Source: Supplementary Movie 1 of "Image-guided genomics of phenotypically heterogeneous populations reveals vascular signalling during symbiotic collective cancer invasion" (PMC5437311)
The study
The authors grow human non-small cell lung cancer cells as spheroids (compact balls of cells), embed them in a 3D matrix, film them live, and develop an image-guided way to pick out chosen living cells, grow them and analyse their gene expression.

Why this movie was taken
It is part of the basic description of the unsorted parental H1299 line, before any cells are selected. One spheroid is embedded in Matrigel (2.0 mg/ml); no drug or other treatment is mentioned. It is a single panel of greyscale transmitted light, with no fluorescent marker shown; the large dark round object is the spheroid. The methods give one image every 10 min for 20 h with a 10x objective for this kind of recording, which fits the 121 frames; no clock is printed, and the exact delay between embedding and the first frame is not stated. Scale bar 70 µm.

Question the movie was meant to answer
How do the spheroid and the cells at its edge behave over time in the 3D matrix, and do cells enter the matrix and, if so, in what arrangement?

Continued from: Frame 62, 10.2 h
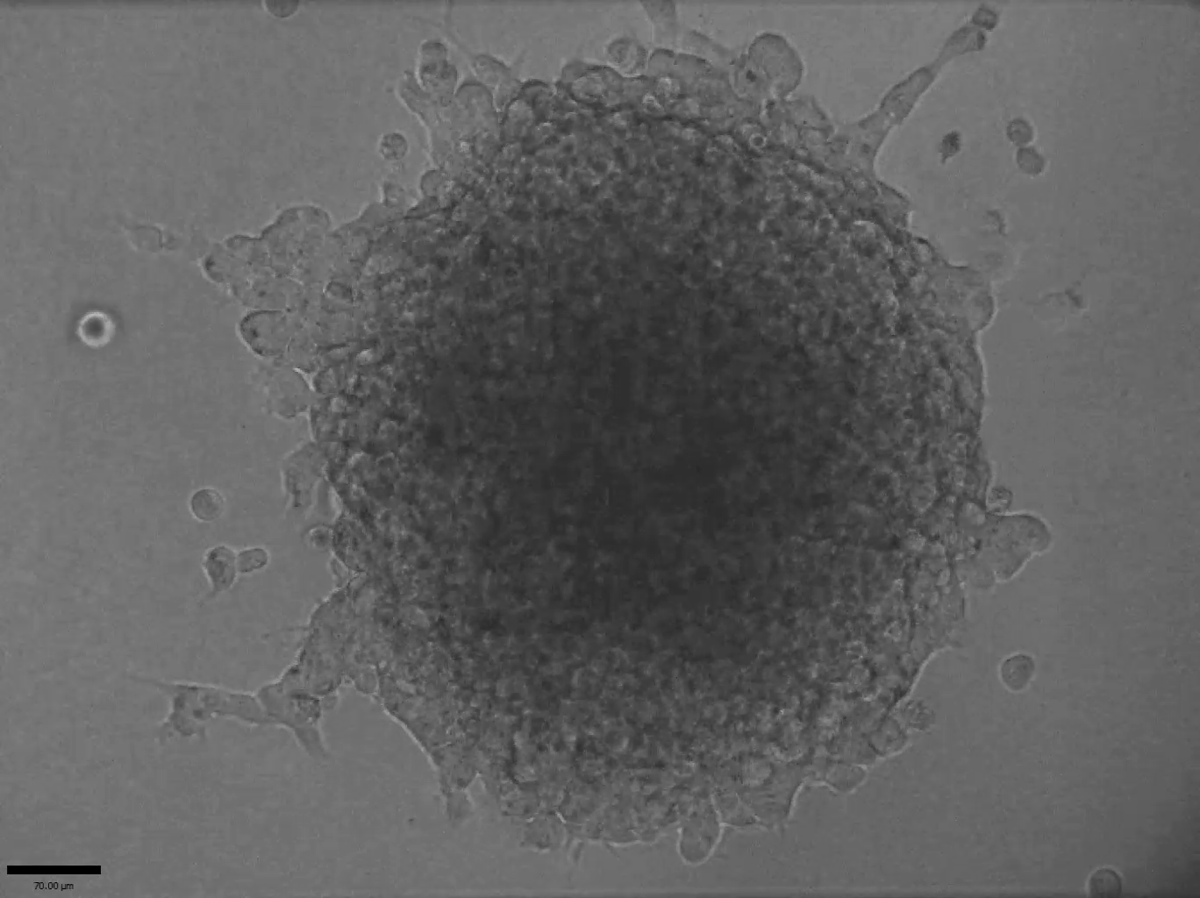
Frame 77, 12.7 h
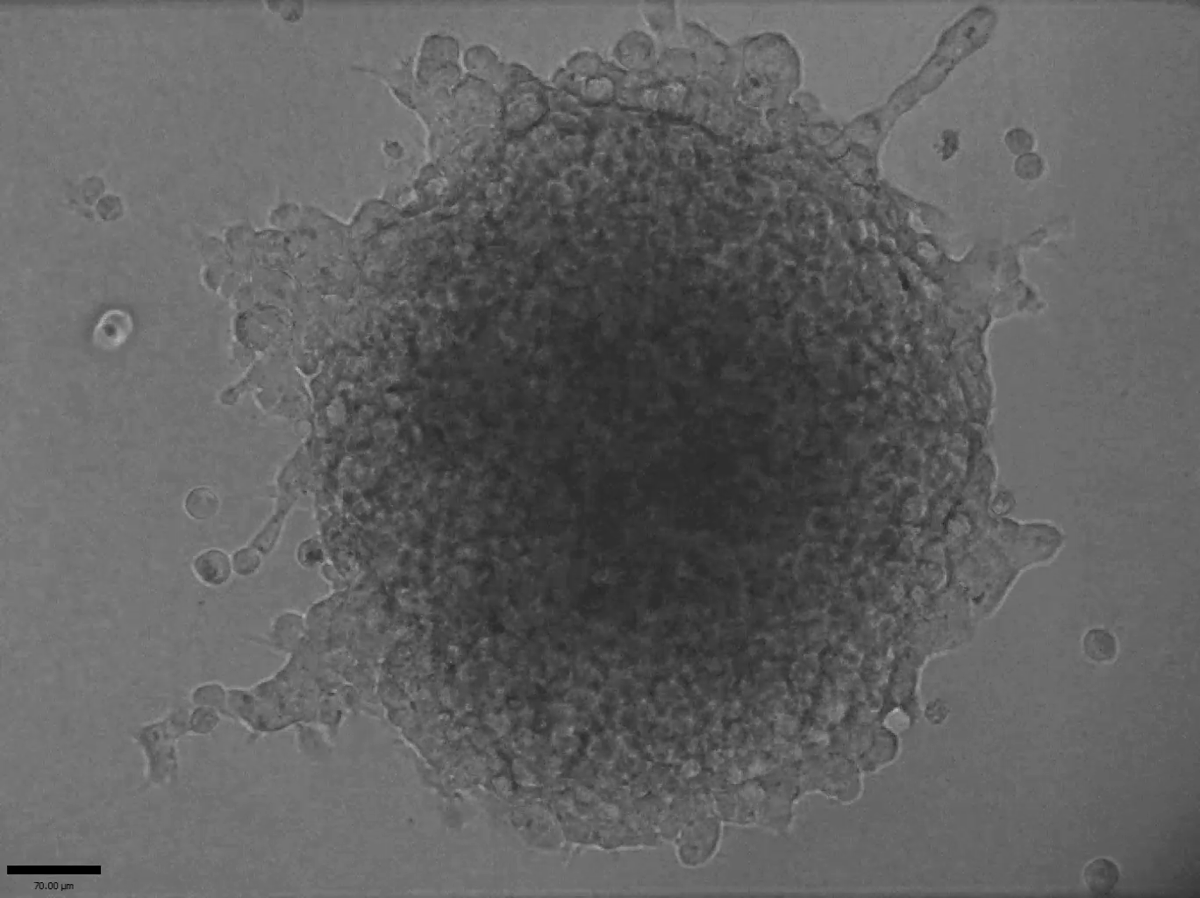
Broken links are being rebuilt at several sites, so detachment in this population is partly reversible. On the left flank, a rim cell sends a tapered process toward the isolated pair from about 11.3 h and meets it by 12.3 h, the second such reconnection. The pair has barely moved and its pointed member has rounded, so the newcomer closed the gap, probably along matrix loosened by earlier traffic. On the right flank, the cell that had strayed from the shoulder comes back: it rounds by 10.7 h, touches a lobe by a stalk at about 11.0 h and ends as part of a forked front.

Ahead of the upper-left lobe, the lone cell gains company by recruitment. A second cell pushes out of the lobe from about 10.3 h, elongates behind the first and meets it by 11.2 h, then loses its own hold on the lobe. Both shorten and round up by 12.3–12.7 h, still touching. The released lower-far-side cell still travels alone, at about 0.5 µm/min.

On the lower flank, a flattened cell spreads out ahead of the rounded front body, probably one of the two daughters, and turns as the new leader, gaining some 35 µm with rounded cells behind. The upper-right file thickens without lengthening.

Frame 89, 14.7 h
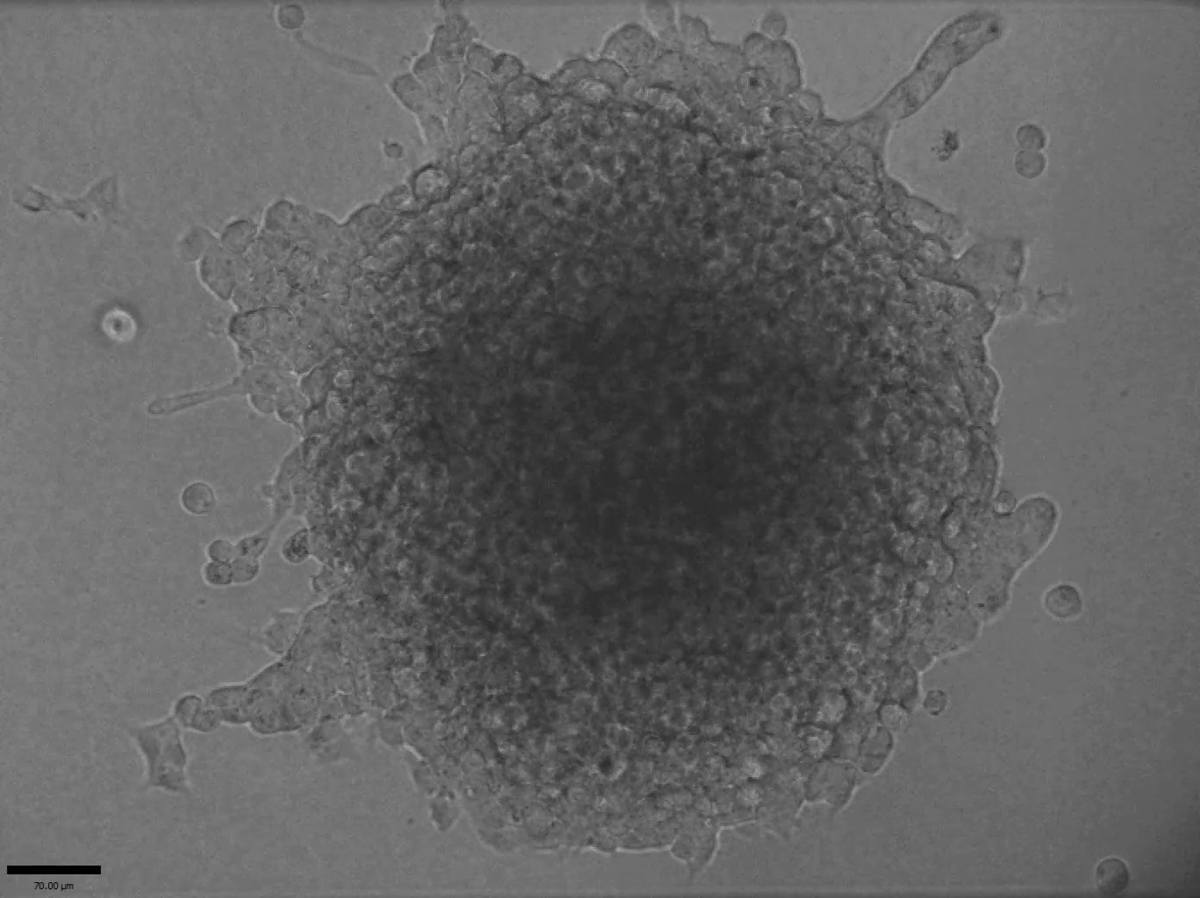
Growth and renewed crawling now reshape the routes more than outward distance does. The two cells ahead of the upper-left lobe, rounded at 12.7 h, respread into elongated, pointed shapes, the front one moving some 45 µm outward. They remain two, so their rounding looks like a pause in crawling rather than mitosis. On the left flank, a true division is likely: the rounded front cell of the rejoined group shows a dark band across it at about 13.2–13.5 h, as aligned chromosomes could give, squares off at 14.0 h and is cleft into two by 14.3–14.5 h, while the tether to the rim thins. The group now holds about four cells.

Just above it, a short spike holds until about 14.0 h, then extends roughly 40–45 µm in 40 min, so new leaders still arise. The released lower-far-side cell turns back some 40 µm toward the spheroid, fastest at the end, so its movement has no fixed outward direction.

The lower-flank leader spreads into a four-cornered shape without advancing, touching its followers at one corner. The upper-right file thickens without lengthening, probably as followers crowd its track.

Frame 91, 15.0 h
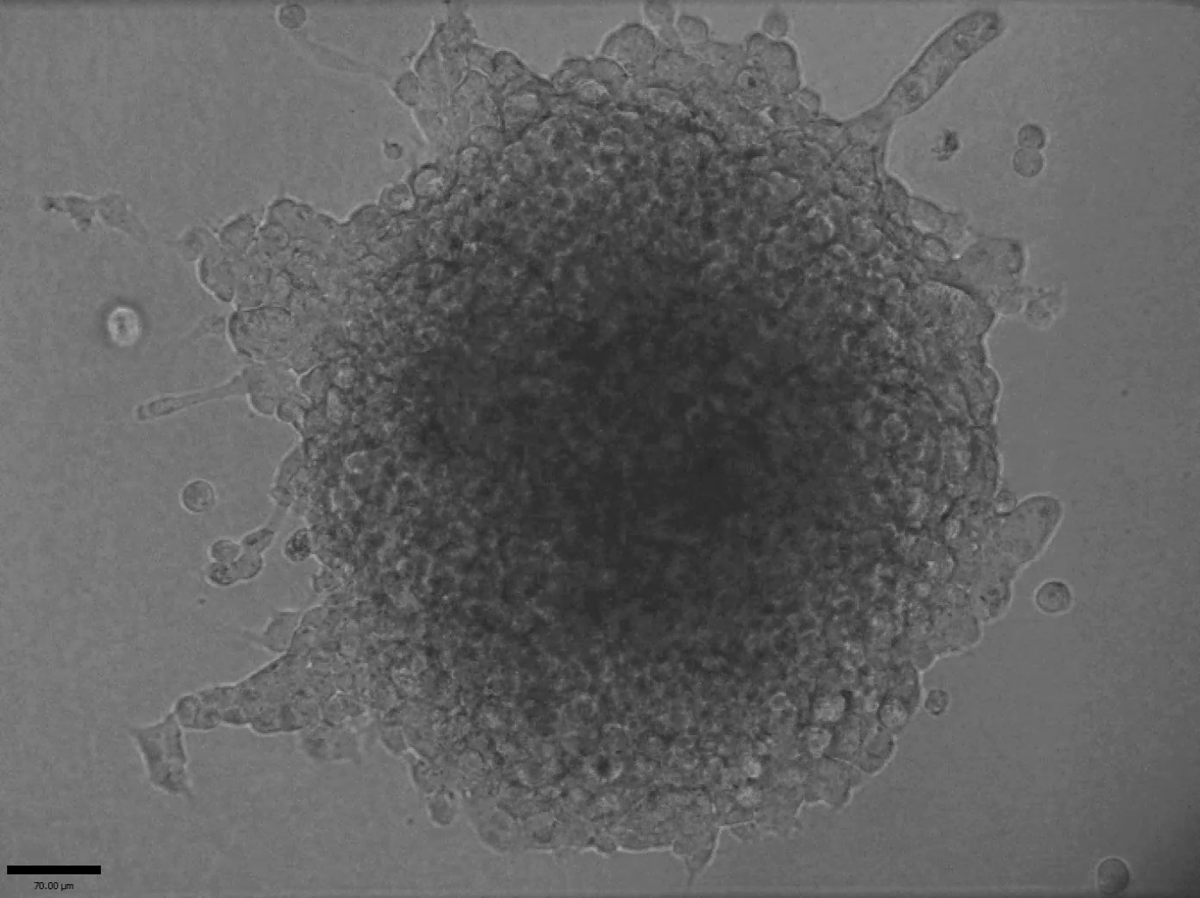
Leaders and free cells are still probing, but their direction is changeable, and this 20-minute interval brings little net invasion. The separated pair ahead of the upper-left lobe shifts roughly 15 µm back toward the spheroid, the rear cell now tapering inward, so the earlier outward run was not a committed direction. Both bodies move together while nearby debris stays put, which argues against drift and fits renewed polarity or pulling by a still-attached neighbour.

On the left flank, the new spike adds about 10 µm, far slower than its initial burst, as if it were now securing its grip. Short processes sharpen just above it and from a rim cell below, so leader formation continues. In the rejoined cluster the two newly separated cells stay rounded and have not respread, while the neighbour nearest the rim lengthens into the tether, keeping the group attached. The released lower-far-side cell still heads inward at about 0.4 µm/min, and the lobe beside it tapers from blunt to pointed. The long upper-right file is essentially stalled.

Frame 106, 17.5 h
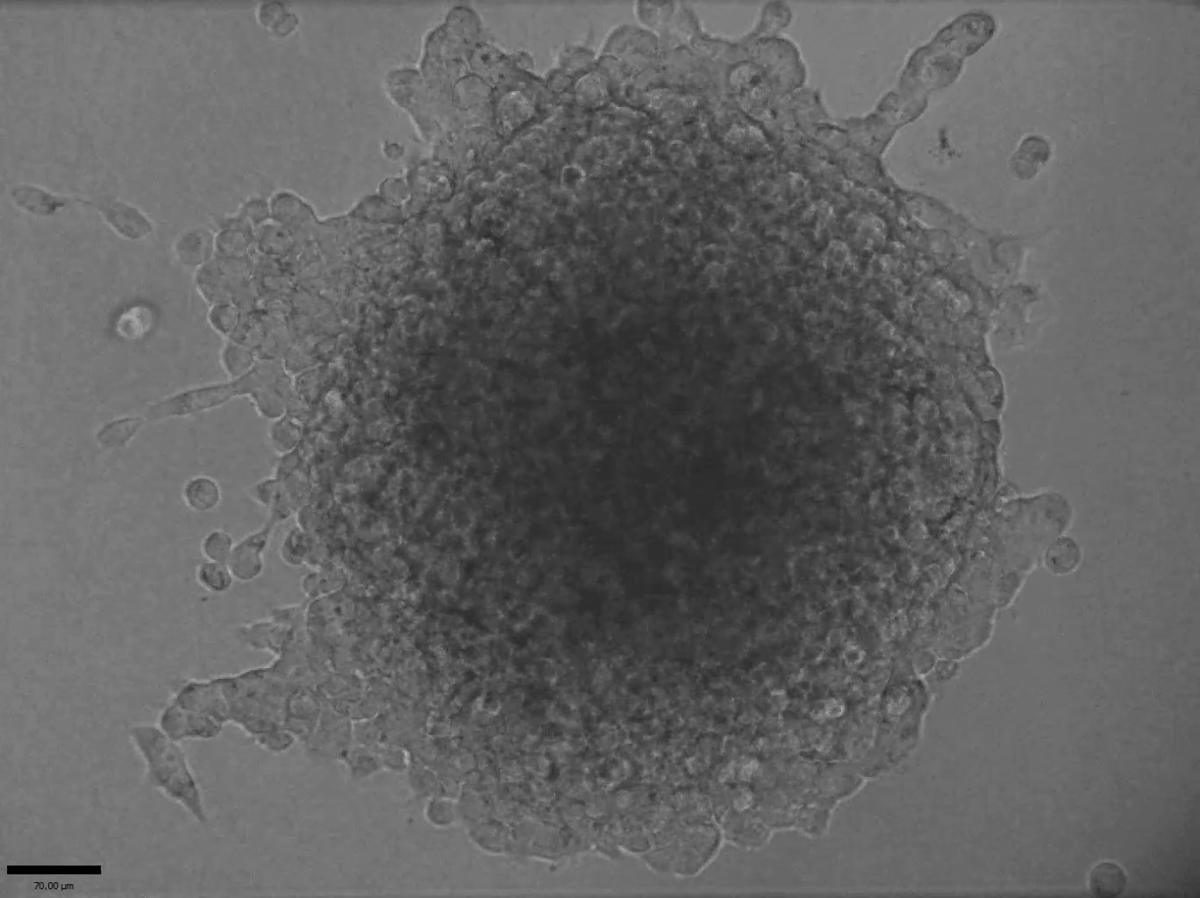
Single cells keep splitting off at the tips of invasion routes, while others stall, turn back or touch the mass again. On the left flank, the spike looks shortened near 15.8 h, re-extends some 35–60 µm by 16.3 h, and by 17.5 h has resolved into a spindle-shaped front cell and a follower tapering from the rim. That front cell has apparently just lost its junction, though a thread too fine to see could remain.

The rear cell of the pair ahead of the upper-left lobe reaches back and touches the lobe by about 15.5 h, and the pair bunches up and drifts inward until about 16.7 h, as a renewed attachment could cause. Its leader then surges roughly 50 µm outward, mostly in the last half hour, leaving a thin thread to its partner, either a retraction fibre or a stretched adhesion.

The released lower-far-side cell touches the nearby lobe from about 15.7 h, probably re-adhering, although overlap in depth is possible. The lower-flank leader narrows into a spindle pointing sideways, and the upper-right file becomes beaded without advancing.

In the rejoined left cluster, the two daughters stay rounded for three hours after separating, so they add cells without yet adding crawlers. The free rounded cell farther up, which never spread, now shows two overlapping bodies, perhaps by dividing, though it lies out of focus.

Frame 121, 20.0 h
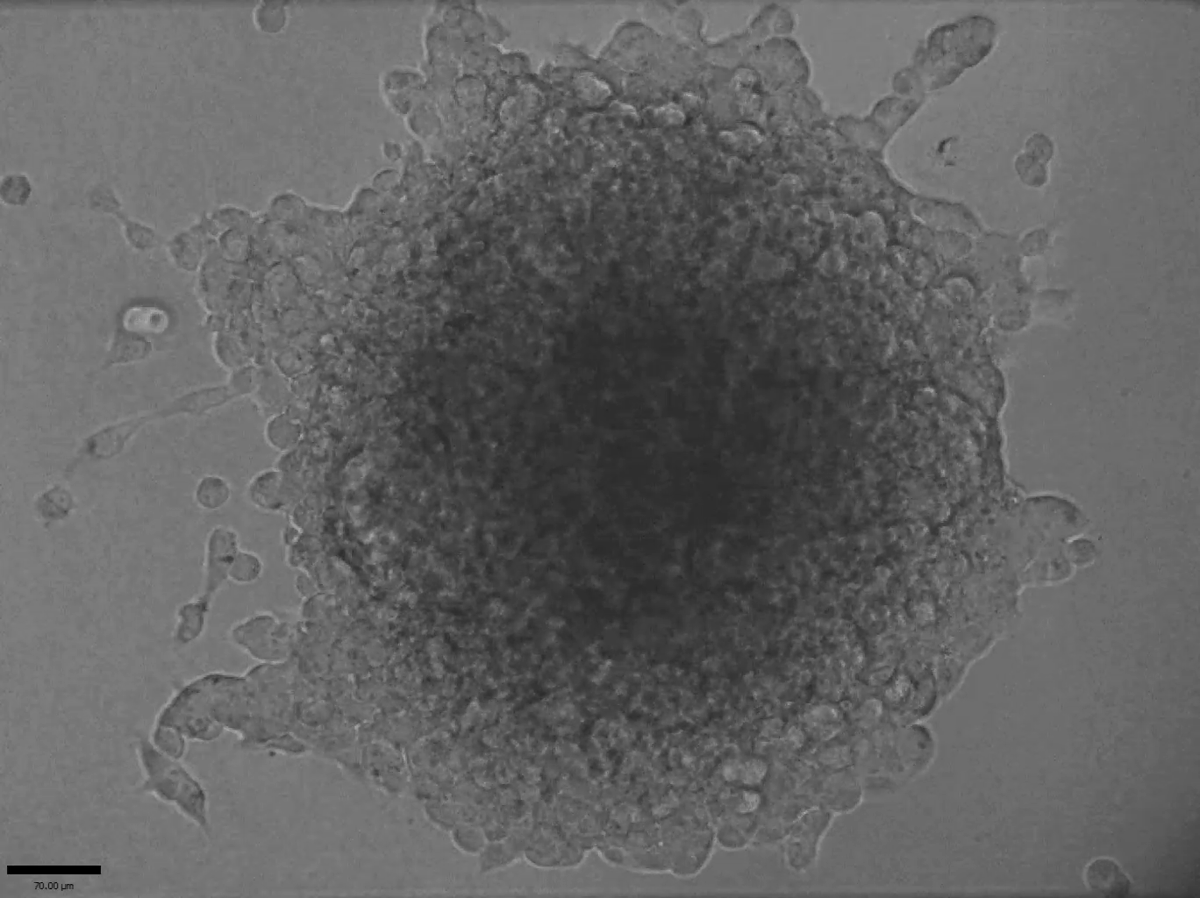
The invading cells keep dividing, detaching and reattaching as the recording ends, so an individual cell can pass between collective and solo invasion within hours; whether some are stable leader types cannot be read from shape alone. Ahead of the upper-left lobe, the trailing cell rounds up and loses its thread by 18.2 h, splits in two at 18.8 h, and its daughters respread by 20.0 h, still linked by a fine strand. This is a clear division, and mitotic rounding probably broke the weakened link.

On the left flank, my call of a lost junction was premature: front and follower touch again from about 17.8 h and stay close until 18.8 h, then part by 19.2 h. The leader rounds some 70 µm farther out while its follower advances along the same track, tailed to the rim. Above, a cell appears at the rim, stands clear of it by about 18.3 h and crawls roughly 50 µm, though it may have come from another depth.

The rejoined cluster loses its tether by 18.3 h, then strings out parallel to the rim, probably under a new leader. The lower-far-side cell stays with its lobe, supporting re-adhesion, while the upper-right file remains stalled.

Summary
H1299 cells leave the spheroid by extending protrusions, presumably gripping Matrigel through integrins, and pulling their bodies forward. Cell–cell contacts decide whether neighbours follow. At 0 h the mass is compact, with a few fine processes at its rim. By 0.8–2.3 h, leaders at separate sites extend at up to about 1 µm/min and draw their bodies outward. From about 2.5 h some cells detach, and by 5.3 h short files and bead-like rows have formed. From 5.7 to 10.2 h, links within files break, re-form and break again, releasing single cells and pairs, and a front cell probably divides. From 10.2 to 14.7 h the upper-left rows persist as a broad lobe, a rim cell reconnects with a stranded pair, a strayed cell returns to a right-flank lobe, and a second cell leaves the upper-left lobe to join one ahead of it. From 15 to 20 h new leaders emerge while other cells divide, stall, turn back or touch the mass again. The projected mass also widens, from roughly 450 to 545 µm, as broad multicellular lobes advance around much of the rim; most of that gain comes in the first half of the recording.

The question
The movie answers the question clearly on entry and arrangement, but only partly on mechanism. Rim cells do enter the matrix, mostly as short files, chains and broad lobes that stay joined to the spheroid, with single cells and small groups alongside. The frames at 2.3 h show early leaders with possible followers. Those at 7.8 h show attached files beside free rounded cells, and those at 14.7 and 20.0 h show lobes, strands and separated cells together. Rim behaviour is uneven and reversible. Contact in transmitted light does not prove junctions, and one focal plane can hide links. One spheroid cannot show whether leaders and followers are stable cell types, nor can it reveal force generation or protease use.

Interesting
1. Division seems to interrupt migration at the front and may break chains. The lower-flank leader rounds and is cleft near 9.3 h, a rounded cell on the left flank splits at 14.0–14.5 h, and ahead of the upper-left lobe a cell rounds, loses its thread by 18.2 h, splits at 18.8 h and respreads. I am confident of the last, fairly confident of the second, less so of the first, and unsure that rounding broke the link. In breast cancer spheroids, mitotic cells are enriched at the leader position (PMC11348062). A nuclear marker plus a junction reporter, with and without cell-cycle arrest, would test it.

2. The upper-right file gains little length after about 7.8 h, yet it thickens and becomes beaded. Stalling is clear in this plane. Its leader may have lost traction or been replaced when the front cells separated, or it may have met denser gel. Single-cell labelling and matrix-displacement imaging could separate these.

3. The mass widens while its outer zone becomes more translucent, which could mean proliferation, or flattening and outward spreading. I am confident of the widening but unsure of its cause. 3D volume imaging with nuclear counts, with and without division blocked, would distinguish them.

